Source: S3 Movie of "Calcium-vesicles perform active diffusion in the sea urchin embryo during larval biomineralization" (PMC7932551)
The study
The authors use lattice light-sheet microscopy to film calcium-bearing vesicles in 3D in live sea urchin embryos (Lytechinus variegatus), in skeleton-forming (skeletogenic) and ectodermal cells, with and without a VEGF receptor inhibitor.

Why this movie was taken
It is one of six example movies of cells and vesicles. It shows a control gastrula-stage embryo (DMSO only), with a small spicule (skeletal rod); the related figure panel is described as just after the three-armed spicule forms. Green is calcein, which marks calcium in vesicles and spicule; it was washed out about 2-3 h before imaging. White is FM4-64, marking cell membranes. The ectoderm is the outer cell layer. The embryo is held in agarose. Single panel: a 3D volume about 40 µm across, built from 80-120 slices and viewed from a fixed angle. Frames in the example movies are 3.26-6.12 s apart; the interval for this one is not given. The printed counter runs from 175 to 574, without a unit (seconds or frame number). No scale bar.

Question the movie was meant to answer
How do the cells and the calcein-labelled structures look and behave over time in a control embryo at this stage?

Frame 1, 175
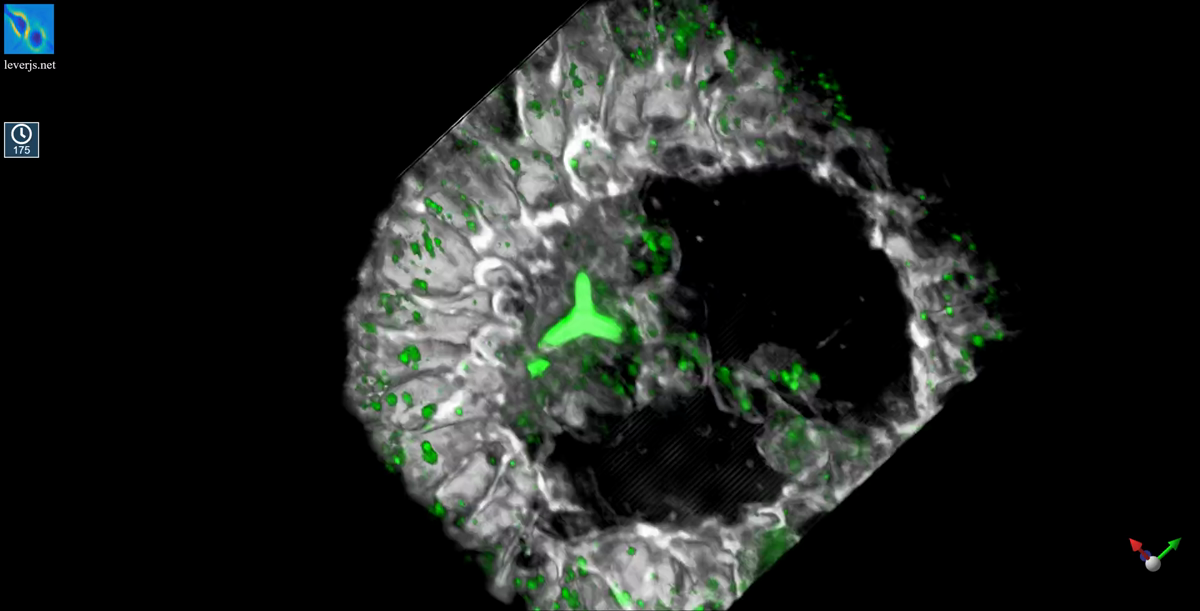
The skeleton-forming cells of this gastrula have begun building a spicule inside the blastocoel, the fluid-filled cavity enclosed by the ectoderm. In sea urchins generally, these mesenchyme cells fuse through their processes into a syncytium. They take up calcium from the surrounding fluid, concentrate it in vesicles, and deliver mineral, largely as amorphous calcium carbonate, into a membrane-bound spicule compartment. VEGF from the ectoderm guides them and sustains skeletogenesis through their VEGF receptor. This DMSO embryo gives the undisturbed baseline, letting us ask how vesicles and cells move while that receptor is active.

The spicule is young: three short, thick calcein-filled arms radiate from one centre, beside a small separate labelled piece that may be another mineral deposit or a part of the rod hidden by the view. Skeletogenic cells cluster around it, and a strand of cells and thin processes runs from the cluster across the cavity, probably part of the syncytial network. Their rounded bodies hold groups of calcein vesicles. The tall ectodermal cells carry vesicles too, many toward their outer side, so calcium-bearing vesicles are not exclusive to skeleton builders. Since calcein was washed out hours earlier, the label reports previously captured calcium; a single frame cannot show delivery or motion.

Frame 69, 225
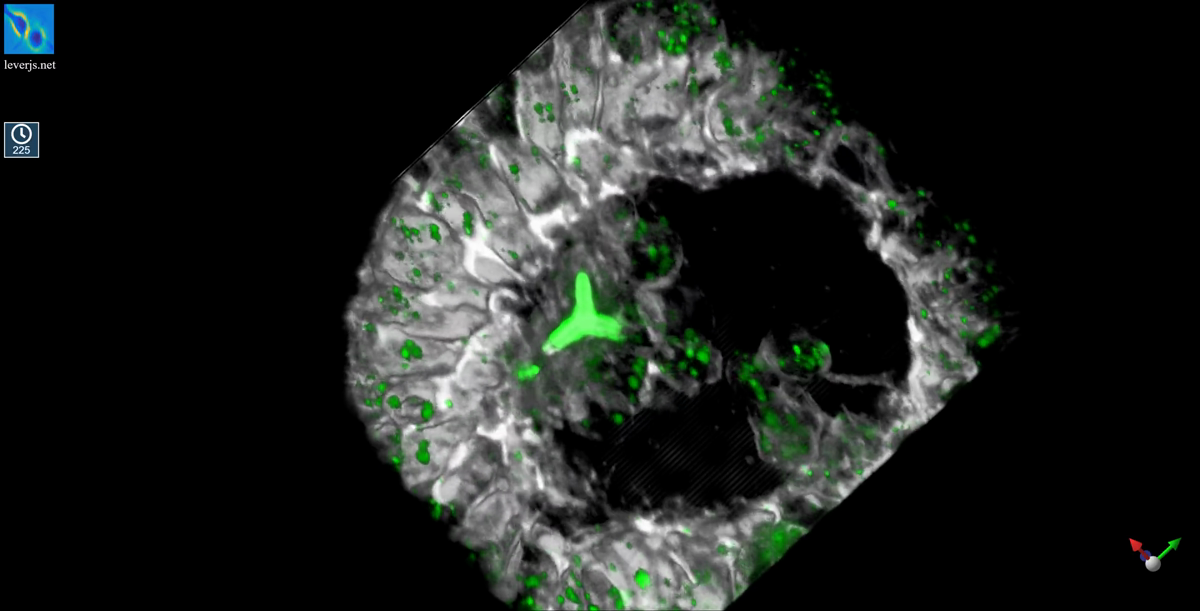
The mesenchyme cells reshape themselves and shuffle their vesicles while the spicule stays nearly constant, so cell movement is much faster than visible skeletal growth. At the far end of the strand, the vesicle-filled cell rounds up. A short tapered process already stands between this cell and the ectoderm by about 188. It lengthens from about 198, becomes a continuous bridge between cell and wall by about 204, and is still attached at 225. This is probably an actin-supported filopodium gripping the wall, as skeletogenic cells are known to do, though which side it grew from is unclear and part of it may have swung into view. A second, much finer thread reaches obliquely into the open cavity above the strand. The larger neighbouring cell, with more diffuse calcein, goes from round to angular, as if pulled or crawling.

Calcein vesicles regroup inside these cells without a clear run toward the mineral, and no delivery is visible. Many ectodermal vesicles stay near their starting places. The three arms do not measurably lengthen. The small separate piece narrows and shifts slightly away, more likely by tilting than dissolving.

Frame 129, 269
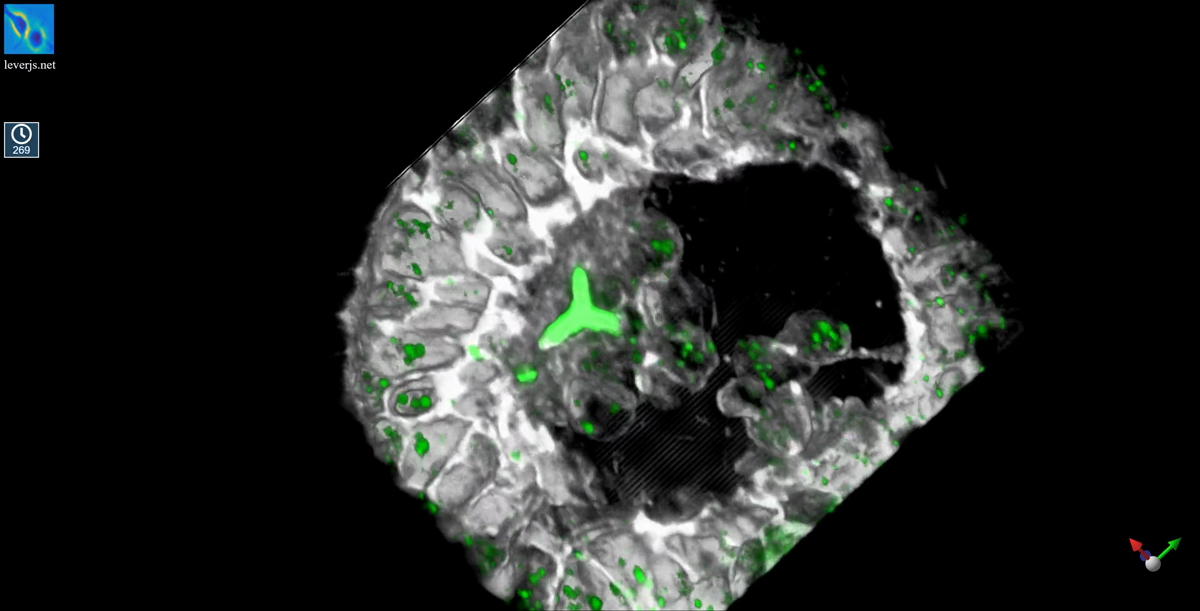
The strand's mesenchyme cells keep remodelling their surfaces while holding their contact with the wall. The process reaching the ectoderm survives the whole interval and stays tethered to its vesicle-filled cell, which fits a lasting adhesion better than a brief probe. The larger neighbour, angular at 225, puts out two separate bulges. A small round knob shows at its base, next to the wall, at about 254; it is full-sized when first seen, so it may have come into view rather than grown, and it has become ragged by about 263. A second, smooth lobe with little calcein then rises from the opposite margin, facing the strand, from about 261 and stands out toward the cavity by 269. This second one grows over several counts, so it is better evidence of active extension: a bleb, pushed out by pressure where the cortex loosens, or a broad actin-driven lobe. That cell's diffuse calcein also becomes less evident, which does not by itself show release.

Vesicles beside the strand cell keep regrouping locally, still without visible delivery to the spicule. The three arms keep their size. The separate labelled piece swells to a compact spot near 237–247, then narrows again; this reversibility supports tilting over dissolution or growth. Many ectodermal vesicles remain near their earlier places.

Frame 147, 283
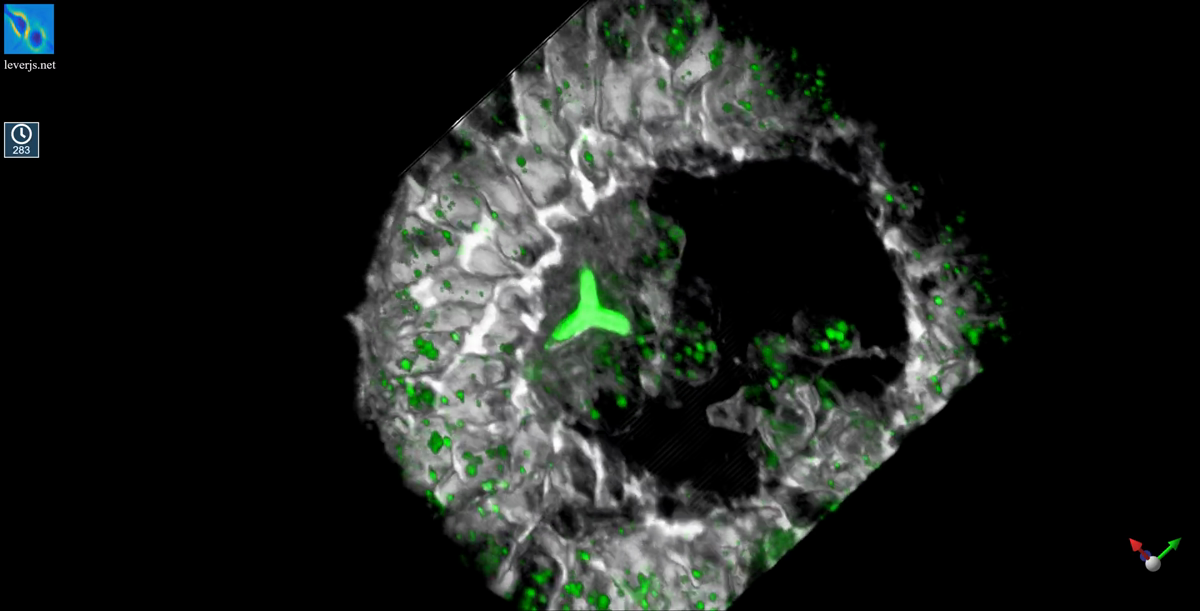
The embryo, or the part of it in view, appears to turn or slide through the imaged volume, so most of the apparent change in the ectoderm is not cell behaviour. Across the wall nearest the spicule, cell outlines change together and more vesicles come into view, too broad a change for new calcium uptake, especially after calcein washout. The separate labelled piece fades from about 276 and is almost gone by 283 while the three arms keep their form, so it probably left the view rather than dissolved.

The strand's mesenchyme cells still show their own remodelling. The smooth bulge turns angular by about 274 and then juts into the cavity as a blunt, calcein-poor lobe. That shape favours an actin-supported protrusion over a pressure-driven bleb, although the changing view could contribute. The process to the ectoderm looks thinner but remains attached, and its cell's vesicles stay clustered, with no visible delivery to the spicule.

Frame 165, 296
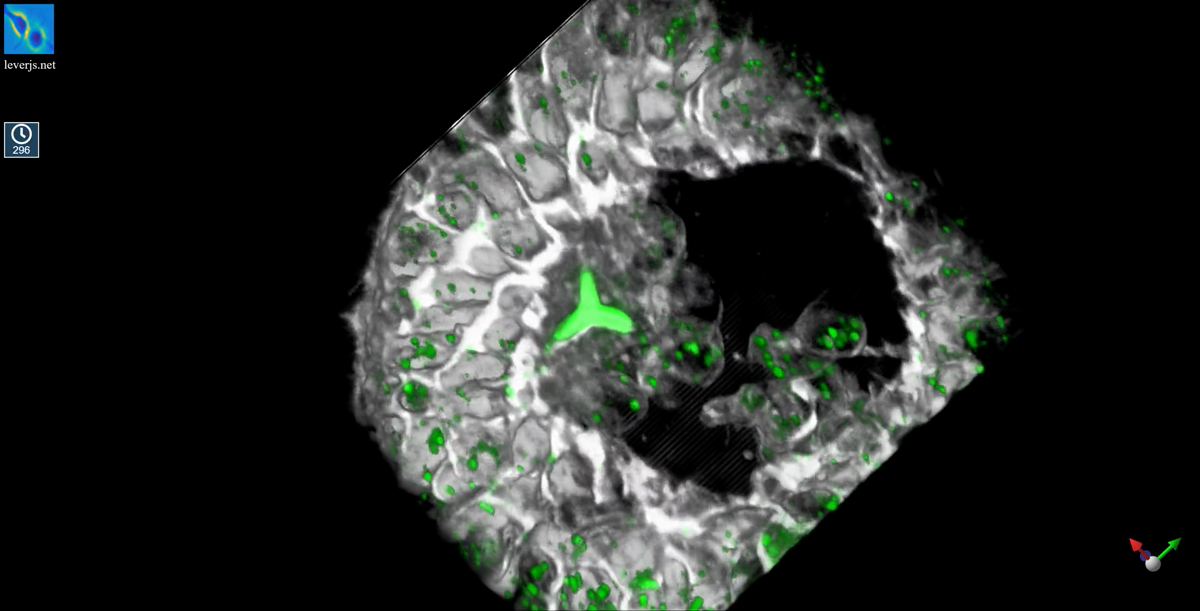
The skeletogenic cells beside the spicule are now reshaping their cavity-facing surfaces as well. A thin curved membrane appears along the vesicle-rich cluster next to one arm from about 285. By 296 a rounded cell outline encloses vesicles that earlier had no clear boundary. This could be a thin lamella spreading and rounding, or a bleb, but the continuing shift of the embryo through the volume could also have exposed an existing edge. The strand's vesicle-filled cell likewise gains a clear rounded membrane around its vesicles.

The calcein-poor lobe persists and becomes longer and more knobbed. That lasting, irregular shape again favours an actin-supported protrusion over a short-lived bleb. The process to the ectoderm holds and looks thicker again, so its thinning at 283 was probably not the start of detachment.

Vesicles near the spicule change position within their cells, but none can be followed into the mineral. The three arms show no clear growth, as expected if mineral is added slowly compared with membrane movement.

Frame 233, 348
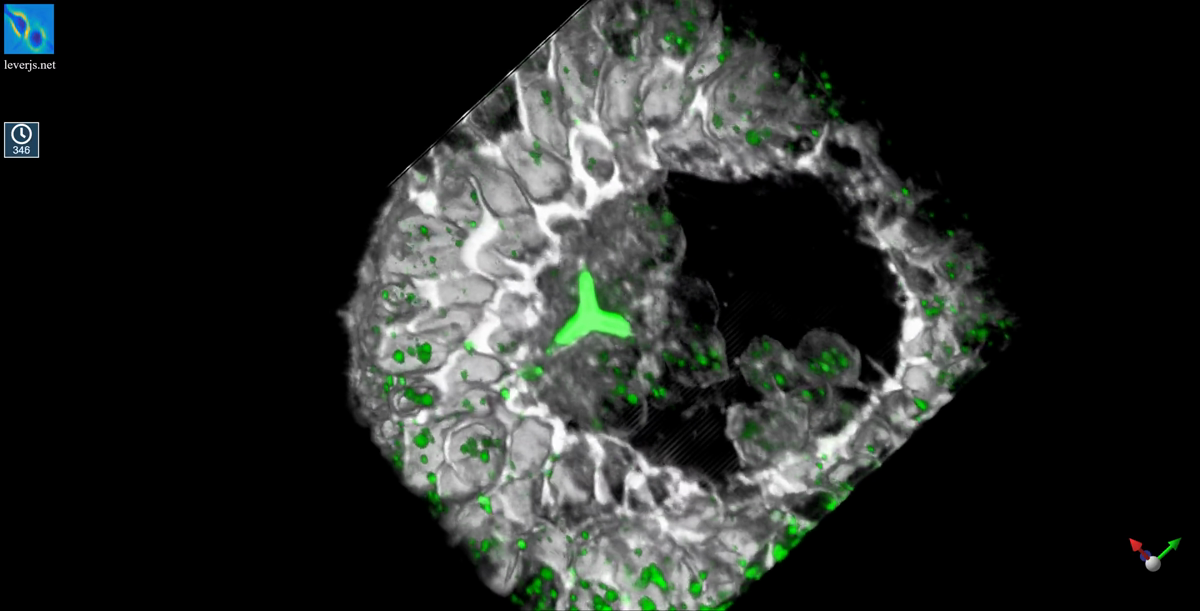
The calcein-poor mesenchyme cell draws in its long protrusion and rounds up, so that lobe was a temporary extension. Its tip hooks by 304, broadens into the cell body by 313, and from about 321 the cell is compact with a wrinkled margin, still uneven near 338. Folding and ruffling fit actin remodelling and retraction, with surplus membrane probably gathering at the edge, although part of the lobe could have rotated out of view.

The neighbouring strand cells also round up, and a fine spike on their cavity side is lost by 346. The straight bridge to the ectoderm is no longer clear after about 304; slender oblique links to the wall at 346 suggest rearranged attachment rather than complete release.

The separate calcein deposit, almost gone at 283, comes back from about 307–311 in the same place beside the spicule arm, as spicule and wall swing back partway toward their earlier position. It had therefore gone out of view rather than dissolved, though it is now fainter and more granular.

Beside the spicule, the thin cavity-facing membrane persists despite changes in outline, while vesicles shift within the cluster and some lie lower by 346. None visibly enters the mineral, and the three arms show no lasting growth.

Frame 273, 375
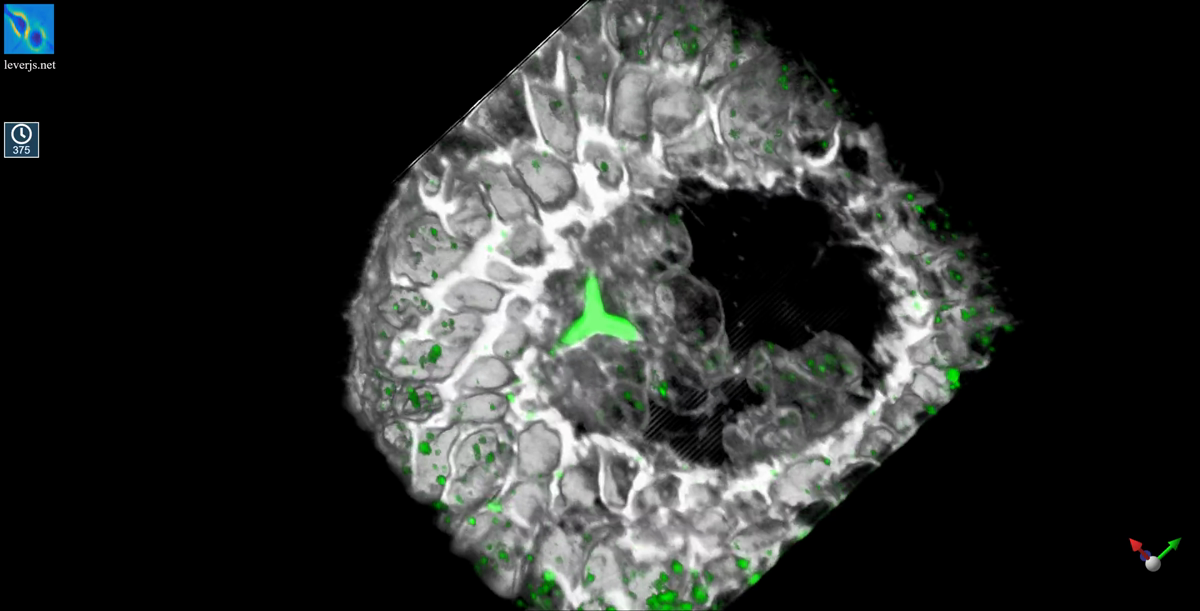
The skeletogenic cells of the strand spread against each other and ruffle again, so the rounding at 348 was only a pause. Two vesicle-bearing cells that were separate and round draw into one broad, angular mass by about 366–375. Closer adhesion could explain this, and so could syncytial fusion, but the membrane view cannot show that their cytoplasm has joined. The calcein-poor cell below them goes from compact to scalloped from about 356, with several folded lobes, probably actin-driven ruffles. A slender process to the ectoderm shows clearly at 356–361, then fades, while a fine cavity-side spike appears near 366–370, fitting rapid filopodial turnover.

Beside the spicule, the thin membrane now outlines a rounded, calcein-poor region, and the cluster nearly meets the strand at a small membrane-rich junction.

Vesicle calcein, and the separate deposit beside the spicule, look weaker in skeletogenic and ectodermal cells alike from about 365. FM4-64 brightens across the whole embryo in the same few counts, so the stronger membrane signal probably hides much of the calcein in this blended view. The cells need not have released calcium or fed it to the mineral, and the three arms do not visibly grow.

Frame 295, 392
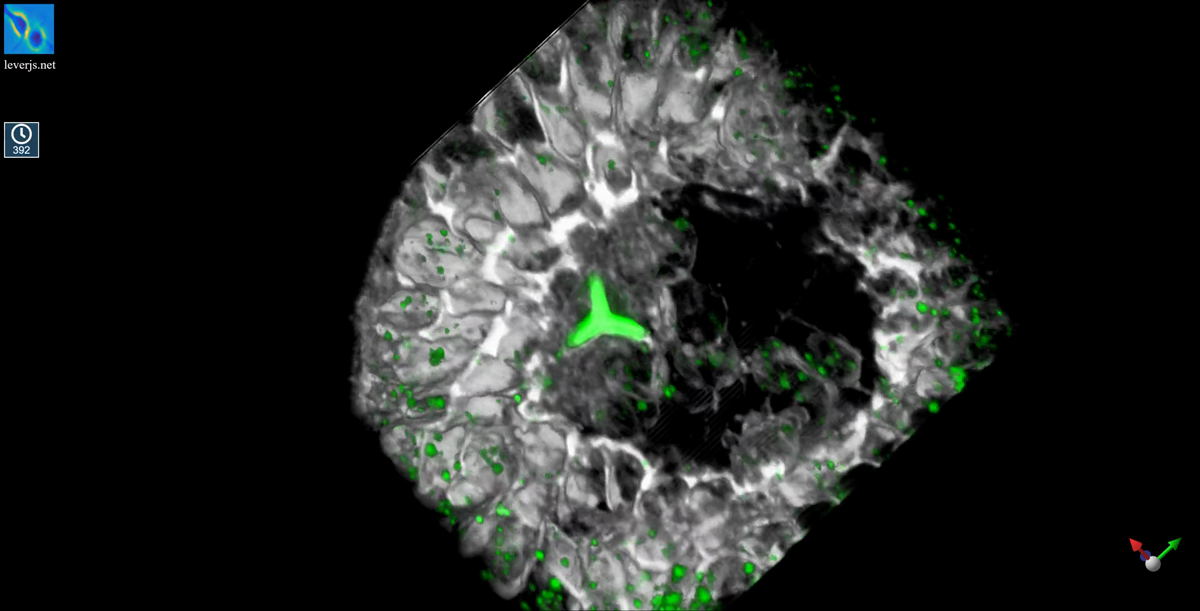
The strand's mesenchyme cells separate into distinct rounded bodies again by about 381–384, so the broad mass at 375 was probably close adhesion rather than a merging of cell bodies, though a thin syncytial link could remain. They then become more angular, and from about 384 fine filopodium-like threads cross the cavity toward the far ectoderm, clearest at 388–392. These are probably new probing contacts, although the turning embryo may have revealed existing ones. The cell below keeps ruffling: its lobes sharpen into petal-like folds and a gap opens between it and the strand. The membrane-rich junction between strand and spicule cluster thins to a fine link.

Vesicle calcein stands out again in the strand and parts of the ectoderm just as FM4-64 dims across the embryo near 389–392. The calcein had therefore been masked, not bleached or released, and after washout no fresh loading is needed to explain its return. The rounded region beside the spicule persists, with vesicles now at its lower end. No vesicle visibly reaches the mineral, and the arms shift together with the wall without clear growth.

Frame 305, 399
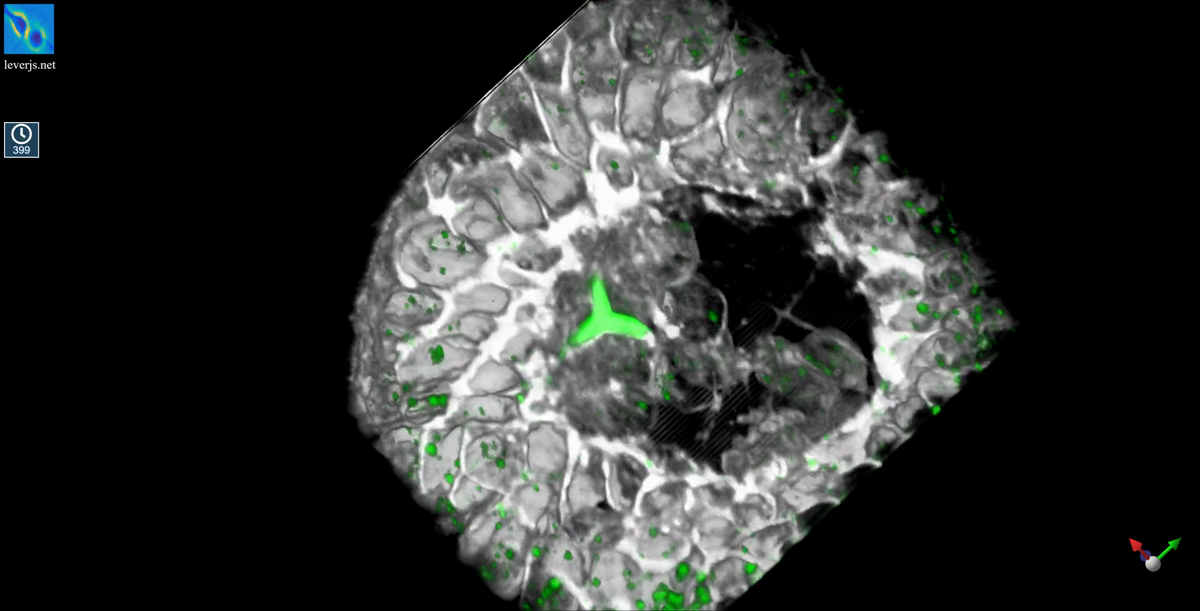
The mesenchyme cells keep their filopodial network extended across the cavity, and its form is now clearer. The faint threads seen at 392 resolve by 398–399 into a cross with a thickened node just above the strand, its arms reaching toward the strand and the ectoderm. This may be a branched filopodium or two processes touching, a step that in sea urchins can precede syncytial fusion. Part of the clarity is not growth, because FM4-64 brightens across the whole embryo from about 397, too widely for local membrane addition.

The rounded, calcein-poor region beside the spicule now looks like a distinct cell body, with a continuous curved edge around one prominent vesicle. Membrane-rich material also stands out at the adjacent arm tip, though whether it is the spicule's sheath is unclear. The strand cells look broader and smoother, and the ruffled cell's lobes fold closer to them.

Strand calcein fades again as the membrane signal rises, so these swings probably reflect the changing view or display rather than release. The arms do not lengthen.

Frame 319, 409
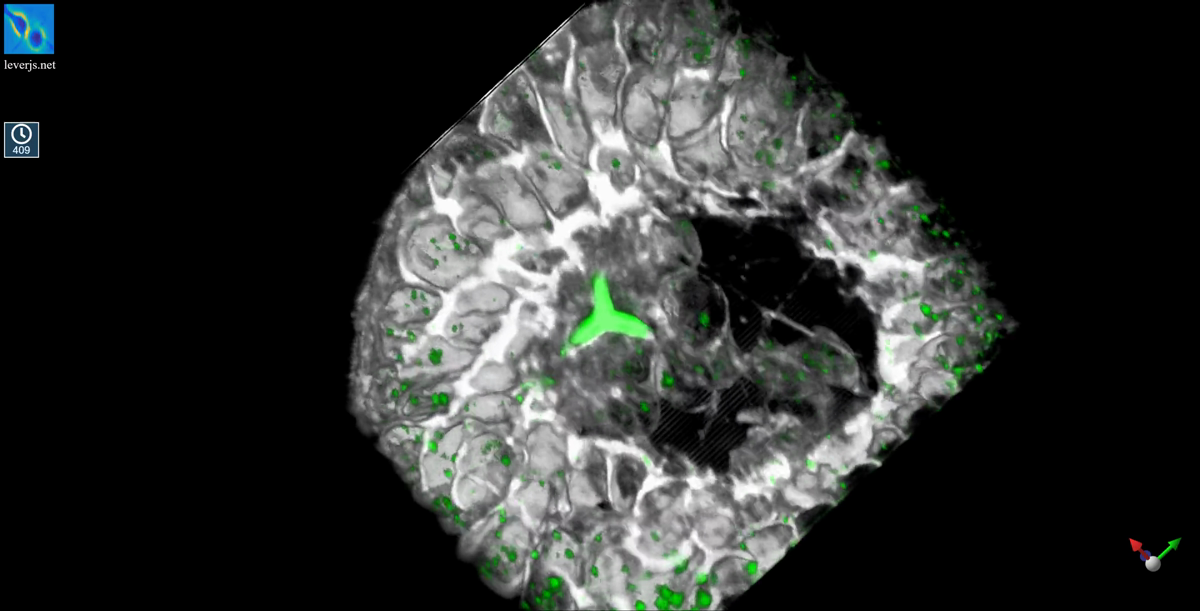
The strand's mesenchyme cells rearrange their filopodia, strengthening one link while others weaken. The cross seen at 399 becomes a triangular node by about 406. By 409 its arm toward the strand is a thick, straight process meeting the strand cell's edge, while the arms toward the ectoderm are only faint, beaded threads. That cell also goes from broad and rounded to tapered along this arm, as expected if the process is under tension, though tilting could add to this. Whether the link is an adhesion or a syncytial fusion cannot be told.

Another branched process hangs into the cavity below the strand throughout, becoming finer but still present at 409. The ruffled cell loses a rounded lobe near the wall but keeps its blunt finger toward the cavity, so it is only partly drawn in.

The membrane-rich spot at the spicule's arm tip disappears by about 406, so it was probably not a stable part of the sheath. Just below that arm, small calcein vesicles give way to one larger spot from about 403, through clustering or fusion, or a change in depth. It stays outside the spicule, whose arms do not lengthen.

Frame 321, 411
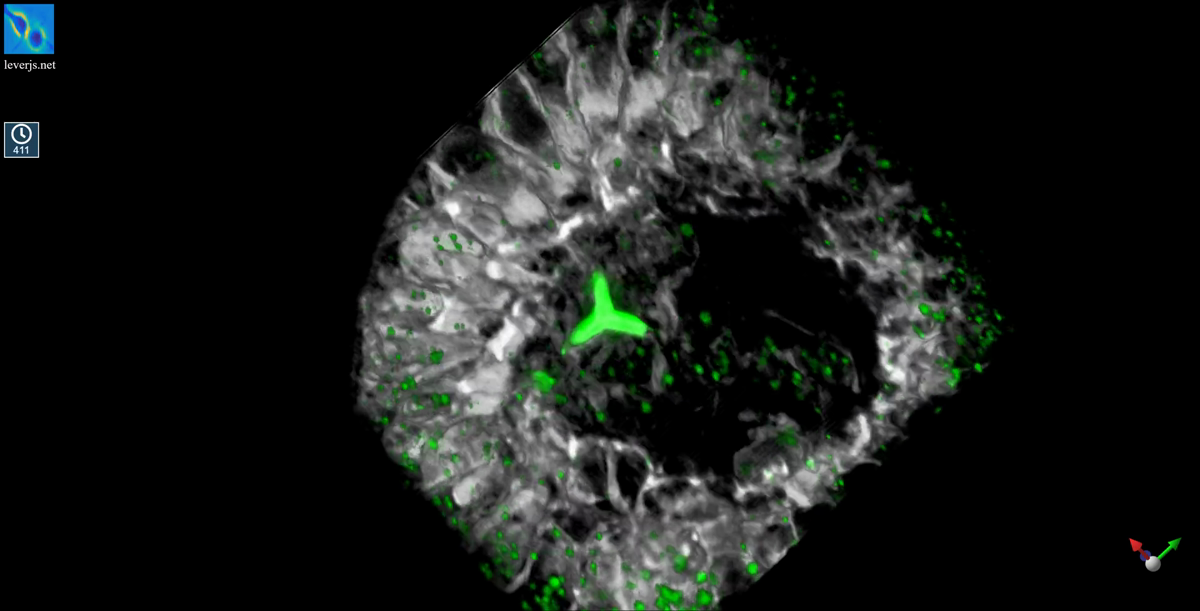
The skeletogenic cells probably do not change much here. FM4-64 dims across the whole embryo within about two counts, too fast and too widely for cells to retract or lose membrane together, so this is more likely a change in signal or display. The rounded cell beside the spicule loses its outline, yet its prominent vesicle stays in place, and the thick process to the strand cell remains as a thin line at the same angle.

As the membrane signal falls, many discrete calcein vesicles stand out, forming a scattered trail from below the spicule arms along the strand toward the far ectoderm. The separate deposit beside the spicule also shows clearly again, in its old position relative to the arm. They were probably there already, since calcein was washed out hours ago. Such a spread fits calcium stores held throughout the skeletogenic network, but shows no direction of transport. Small vesicles reappear beneath the spicule, weakening the clustering or fusion suggested at 409. None visibly enters the mineral, and the arms keep their length.

